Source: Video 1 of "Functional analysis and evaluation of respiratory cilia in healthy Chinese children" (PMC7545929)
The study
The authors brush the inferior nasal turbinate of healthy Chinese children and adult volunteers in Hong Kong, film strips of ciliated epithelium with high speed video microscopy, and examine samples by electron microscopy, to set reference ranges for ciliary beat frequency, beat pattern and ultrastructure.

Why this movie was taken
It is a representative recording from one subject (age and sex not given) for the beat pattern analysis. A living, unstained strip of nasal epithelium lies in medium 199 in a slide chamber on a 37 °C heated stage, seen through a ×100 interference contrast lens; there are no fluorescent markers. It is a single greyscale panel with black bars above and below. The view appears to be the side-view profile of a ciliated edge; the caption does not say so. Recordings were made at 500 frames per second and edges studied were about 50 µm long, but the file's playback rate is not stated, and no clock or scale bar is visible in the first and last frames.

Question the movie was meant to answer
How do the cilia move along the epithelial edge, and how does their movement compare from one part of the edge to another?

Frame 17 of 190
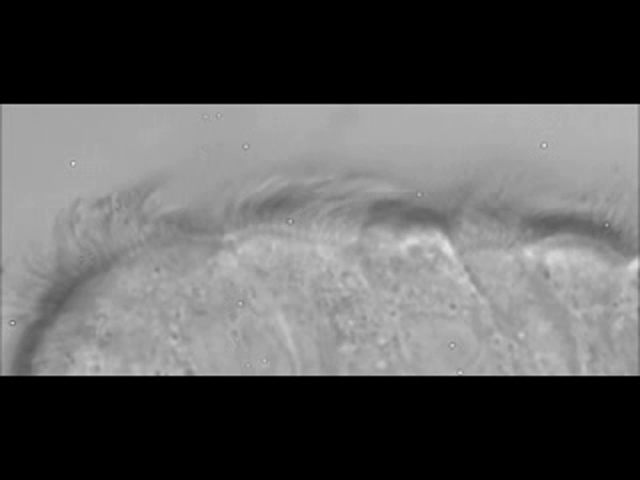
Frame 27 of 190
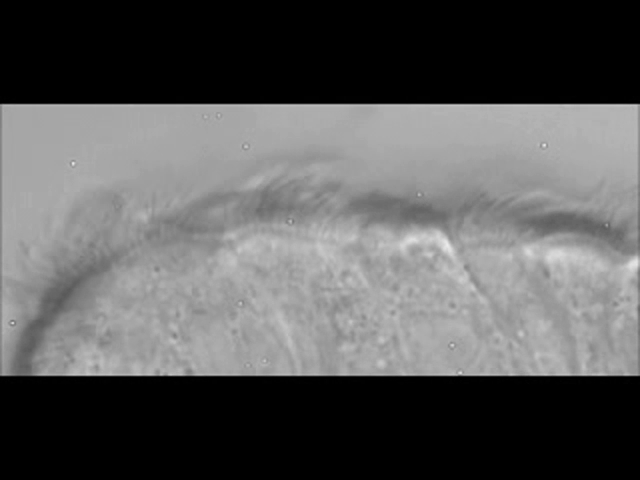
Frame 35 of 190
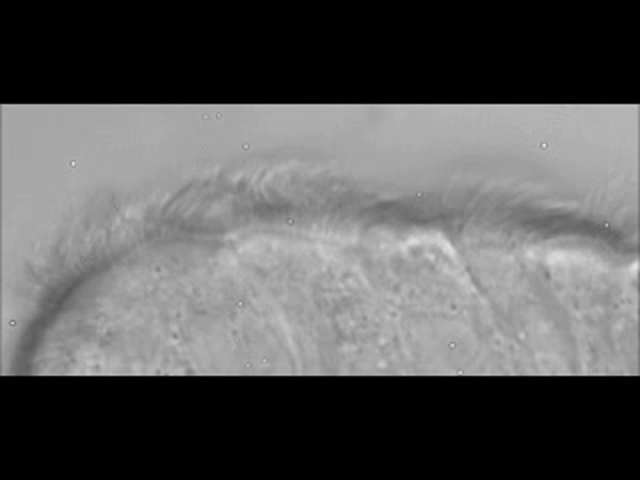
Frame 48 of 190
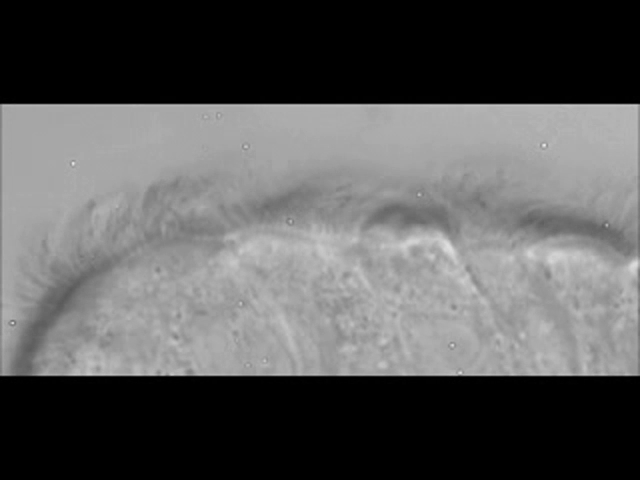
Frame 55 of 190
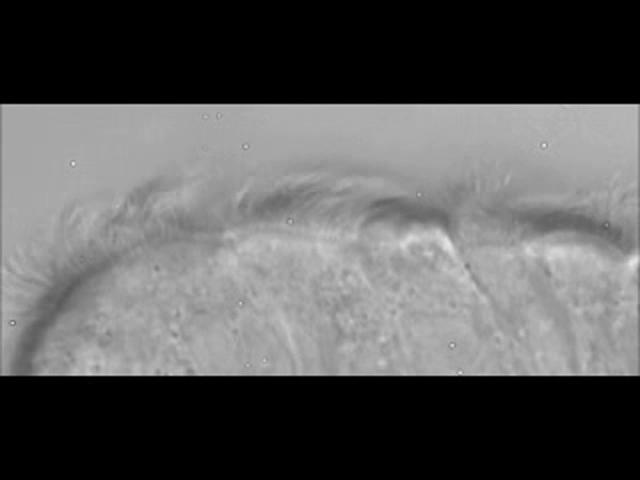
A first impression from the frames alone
Neighbouring ciliary stretches may be slipping in phase rather than staying locked. Seen: each time the upper-shoulder cilia form a similar long-tailed hook pointing domeward (about frames 17, 60, 103, 146 and 188), the stretch between shoulder and dome is at a later stage. It lies long and flat at 17 and 60, is starting to gather at 103, is clearly lifting at 146, and is high and rounded at 188. By eye the hooks recur about every 43 frames and the dome-side swings about every 40 (ending near 12, 52, 92, 131 and 172). The lag would then grow from a few frames to roughly 16, a sizeable part of a cycle. Inference: the apparent metachronal wave may partly be two groups with slightly different intrinsic rates drifting past each other, with coupling too weak to lock them in this excised strip. A wave read from one or two cycles would look stable and miss this. My earlier notes treated the frequency difference as too small to trust; the ordered posture change at matched hooks is a separate line of evidence for it. Caveats: the hook lasts about 10 frames, image updates are uneven, and fewer than five cycles were recorded.

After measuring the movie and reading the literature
Neighbouring cilia groups drift out of step
In one clip of one healthy nasal strip, a middle group of cilia beat about 8% faster than the cilia on both sides and gained roughly a third of a cycle on them over about four beats; why is untested.

What could not be tested comes first: no recording long enough to separate drift from a slow wander or an approaching slip, and no change of coupling. The claim covers one edge, one clip and about 4.5 beats.

Within that limit the first reader's observation holds. The middle stretch, x210-340, beats faster than the cilia on both sides: 29 of 30 moving tiles have a period at or below 41 frames, while 21 of 21 tiles on the left shoulder and 16 of 16 on the right are above it (medians 39.0, 42.75 and 43.0). The dome beside it is mixed, 7 of 12 against 5 of 12, and is left out. Region fits, complex PCA, self-similarity and an iterative phase fit agree on the split; flow is noisy. A time-warped copy of the shoulder is read correctly. At 1/500 s per frame, an assumption, the rates are about 11.7 and 12.8 Hz.

The lag grows. Between frames 30 and 165 the middle bands gain 0.25-0.39 cycle on the flanks in 32 of 32 band pairs, which share bands and are not independent; pairs within a group change by no more than 0.09. Another method gives a mean of 0.33. Matched shoulder hooks show the middle at progressively later postures.

Several results count against a strong reading. The drift was nearly flat for two cycles and then quickened. In the first half one shoulder region and one middle region hardly differed, 40.8 against 40.2. If per-cycle jitter were 0.08-0.10 cycle rather than the 0.044 measured, chance alone would give this gain 4-10% of the time, and the zones were chosen after seeing the rates. Frame jumps and tissue rocking do not explain it.

So a rate difference and growing lag were seen; intrinsic rates and weak coupling are inferred, and partial locking is still open. In four other movies the lag could not be compared; rate patches appear in two of them, in other views.

The source paper measured five areas per edge, notes differing rates within samples, and calls this video coordinated along the whole edge; no phase is reported in the text read. The nearest paper opened shows frequency patches confining synchrony in zebrafish; Volvox shows complete slips; one airway study finds rate patches only weakly linked to lost coordination. What is left as new is one human side-view example.

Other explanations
1) Random phase wander: with the observed step SD of 0.044 a net 0.33 has probability about 0.0002, but with SD 0.08 it is 0.04 and with 0.10 it is 0.10. The SD comes from few, non-independent pairs, and the groups were picked after seeing rates. About 15%.
2) Locked state with a slowly changing lag, or an approaching slip: fits steps of .06, .02, .11, .15; not excluded. About 30%.
3) Frame timing or compression: jumps into frame 4 and around 84-87 hit all regions at once and cannot give two rates in the same frames. About 3%.
4) Tissue rocking at 33-35 frames, range up to about 3 px: removing it leaves 42.75-43.0 against 39.0-39.5. About 3%.
5) Cilia at another depth overlapping the middle: not excluded; it would change which cells are fast, not that two rates exist. Probabilities overlap and do not sum to one.

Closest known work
Nearest: PMC9940908 (opened): zebrafish nose and brain cilia form stable frequency patches that confine synchrony locally while metachronal waves persist. Same: patches, local synchrony, waves. Differs: species, top view, long recordings. Left as new: a beat-by-beat growing lag between stretches of one human nasal edge in side view, in one clip.
PMC4528573 (opened): Volvox groups with a frequency bias slip by whole cycles; same proposed mechanism, but complete slips, which were not seen here.
PMC13672628 (opened): patchy airway beat-rate maps, with only a weak link between rate patches and lost spatial correlation; this counts against rate steps as the general cause of disorder.
PMC6467870 (opened): cultured human airway cilia do not beat uniformly across a field. PMC8827335 (opened): disordered waves in excised airways. PMC10394421 (opened): beat-rate maps in airway cultures.

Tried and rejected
One-cycle template lags were scattered and disturbed by the frame 84 jump. Hilbert ends (15 frames) were dropped. Band x60-90 lost 0.83 cycle and its fit period was 51.7: unstable, not used, though it goes against uniform shoulder behaviour. Lower-left and far-right phases were unstable; far right shifted by -0.23 in one step against right in a check. x380-420 read 38.7 then 47.5 in halves, so the dome is left out of the claim. Flow is only a weak check. The 33-35 frame tissue rocking has no known source. Movie 2 is dominated by tissue motion near 65 frames and movie 3 by one period near 29; neither shows rate patches as in movies 4 and 5.

